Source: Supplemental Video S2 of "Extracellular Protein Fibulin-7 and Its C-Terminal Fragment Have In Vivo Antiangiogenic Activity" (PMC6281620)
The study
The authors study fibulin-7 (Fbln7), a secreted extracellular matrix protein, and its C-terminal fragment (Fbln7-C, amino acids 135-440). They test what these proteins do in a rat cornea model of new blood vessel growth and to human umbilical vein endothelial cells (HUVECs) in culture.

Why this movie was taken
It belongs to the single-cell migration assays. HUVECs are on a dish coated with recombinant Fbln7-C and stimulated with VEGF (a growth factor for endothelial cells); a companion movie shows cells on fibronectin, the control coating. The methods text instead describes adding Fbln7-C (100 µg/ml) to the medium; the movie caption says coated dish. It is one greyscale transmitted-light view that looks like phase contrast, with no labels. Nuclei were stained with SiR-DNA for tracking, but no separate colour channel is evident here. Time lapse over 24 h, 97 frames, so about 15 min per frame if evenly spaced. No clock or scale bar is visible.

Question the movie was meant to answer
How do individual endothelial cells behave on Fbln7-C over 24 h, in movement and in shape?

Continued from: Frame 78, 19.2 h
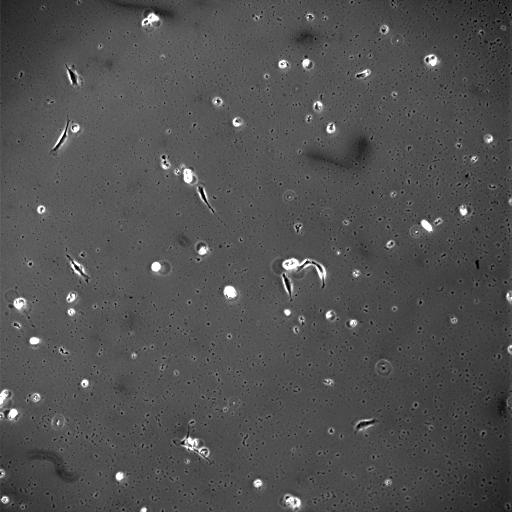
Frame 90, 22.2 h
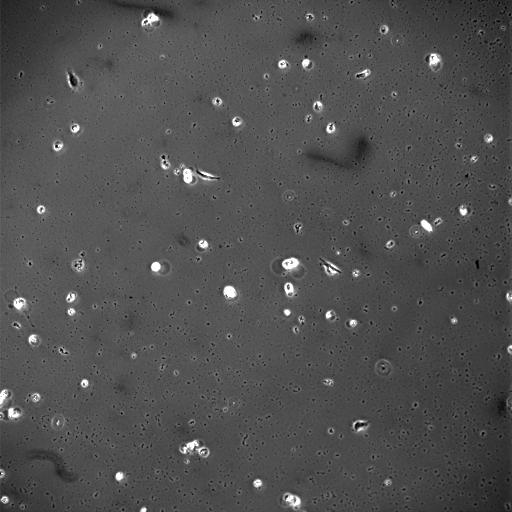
Rounding now outpaces recovery in these HUVECs on Fbln7-C: about eight cells were extended at 19.2 h, but only four still have an elongated or irregular shape, two of them short. Both left-side spindles are spheres by 19.8 h and never re-spread; after nearly two hours round, the lower turns dull and granular by 21.5 h and the upper darkens at its centre by 21.8 h. The cell in the lower cluster loses its arms by 20.0 h, and the cluster later breaks up into small bodies. Prolonged detachment followed by death is likely, perhaps through lost integrin survival signalling (anoikis), though culture stress could contribute.

The arch recoils into one bright mass against the doublet by 19.8 h. The mass then pulls off on a thin link, is free by 21.0 h, and by 22.2 h carries extended arms along a new axis beside a second, rounded outline. This keeps my two-cell reading and suggests that only one partner has re-extended. The spindle below rounds by 20.8 h and stays round. The cell below the upper bright body swings its axis, shortens and re-extends, so its polarity was also temporary.

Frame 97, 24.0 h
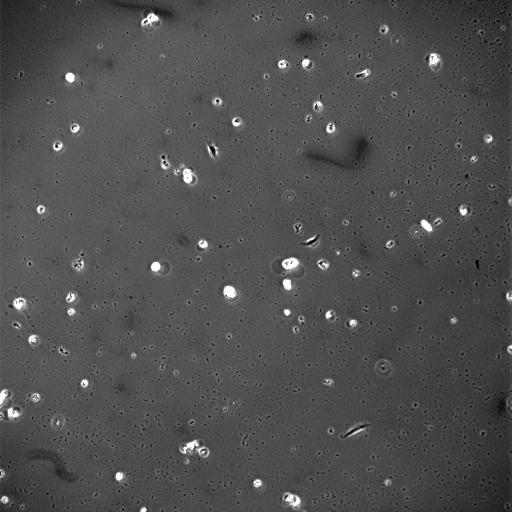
The few HUVECs still gripping Fbln7-C remain motile at 24 h, but only three are clearly extended; most others stay round, so the late loss of attached cells has not reversed.

The spindle beside the bright upper doublet shortens, pivots alongside it by 22.8 h, then crawls away by 23.5 h, passing through a star shape before turning again. The lower-right cell builds from a compact form into a long spindle by 23.5 h and holds it, showing that protrusion and traction survive.

Grip fails elsewhere: the upper-left cell retracts, re-extends by 23.5 h, then becomes a sphere by 23.8 h. A rounded cell under the central bright body spreads by 22.5 h, stays elongated for about an hour, then rounds by 23.8 h, probably by contractile recoil. Its right-hand neighbour crawls off by 23.5 h and leaves a dull, round body. That body is most simply the other cell of the former arch, carried along since the two collapsed together and now probably dead, rather than a daughter.

On fibronectin, about forty cells in a similar field are still flattened or extended at this time, so losing nearly all attached cells is not simply the fate of this culture after a day of imaging, although one field per coating cannot exclude other differences between the dishes.

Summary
An endothelial cell crawls by gripping matrix, protruding an actin-rich front and pulling up its rear with actomyosin; here VEGF supplies the drive and Fbln7-C the coating. At 0.0 h the HUVECs are attached and polarised, but mostly as narrow spindles or three-armed bodies. Over the next hours they are motile yet unstable: arms extend, recoil within about 15 minutes and regrow along new axes, probably because the pull on a few immature anchors repeatedly exceeds their hold. Rounding comes in waves (3.5–4.0 h, 12.0–12.5 h) and resolves as division (two bodies by 1.5, 2.2, 4.8, 7.8 and 9.2 h), as re-spreading of one cell (6.8–7.0 h, 10.8–11.0 h), or not at all. Broad lamellae are rare and brief (14.5 h), and contacts usually break; three flat cells that pile together collapse as one mass (12.2 h). From about 16.5 h some spheres turn dull and granular, suggesting death. By 19.2 h about eight cells are extended, and by 24.0 h only three, while bright or granular round bodies remain. Those three were still moving or reshaping in the last hours.

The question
In shape, individual HUVECs on Fbln7-C are thin, poorly spread and changeable, alternating between spindle, star and sphere, and most end rounded (compare 0.0, 5.0, 10.2, 14.5 and 24.0 h). In movement, they shuffle, pivot and reverse; runs of several cell widths occur (14.8–16.2 h) but are uncommon, and the horizontal lower-right spindle ends less than its own extended length from where it began.

The fibronectin movie shows what differs. Spindles, three-armed cells and quick arm recoil occur there too, and cells that are moving shift about as far per 15 minutes on either coating. But fewer cells move on Fbln7-C: about 18 objects shift detectably per interval in the first 6 h and 3 in the last 6 h, against about 33 and 23 on fibronectin. Abrupt collapses into spheres, counted by one rule, number ten against two in the first 12 h, and at 24 h about forty cells remain attached on fibronectin against three. So the population deficit is mainly lost attachment and fewer active cells rather than slow steps. This supports an effect of the coating, but it is one field each; differences in dish, debris or density remain possible, and absolute speed needs a scale.

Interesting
First, some cells become spheres and re-extend as apparently one cell within 15–30 minutes (6.8–7.0 h, 10.8–11.0 h). This suggests recoil from weak adhesion; I am moderately sure. In other HUVEC work Fbln7-C blocks maturation of focal complexes and lowers RhoA activity and contractility [PMC7238533], so weak anchors may matter more than strong pulling. Live paxillin and actin imaging with mild ROCK or myosin inhibition would tell: collapses should fall if tension drives them, and change little if anchors fail by themselves.

Second, some retracting tips leave fragments (2.2–2.5 h), and one severed arm keeps shifting for about an hour before shrinking (to 13.8 h), while other tails release cleanly (15.0 h). Adhesion may be patchy, with a few anchors too strong to release. I am fairly sure of the severing, less of active movement. Labelled coating, integrin imaging and membrane dye would test both.

Third, late rounding precedes dulling (16.5–17.0 h; spheres from 19.8 h dull at 21.5–21.8 h), consistent with detachment-induced death (anoikis). My confidence is low to moderate, since death could come first. Live caspase and membrane-integrity reporters, caspase inhibition, integrin activation and an unilluminated control would separate these.

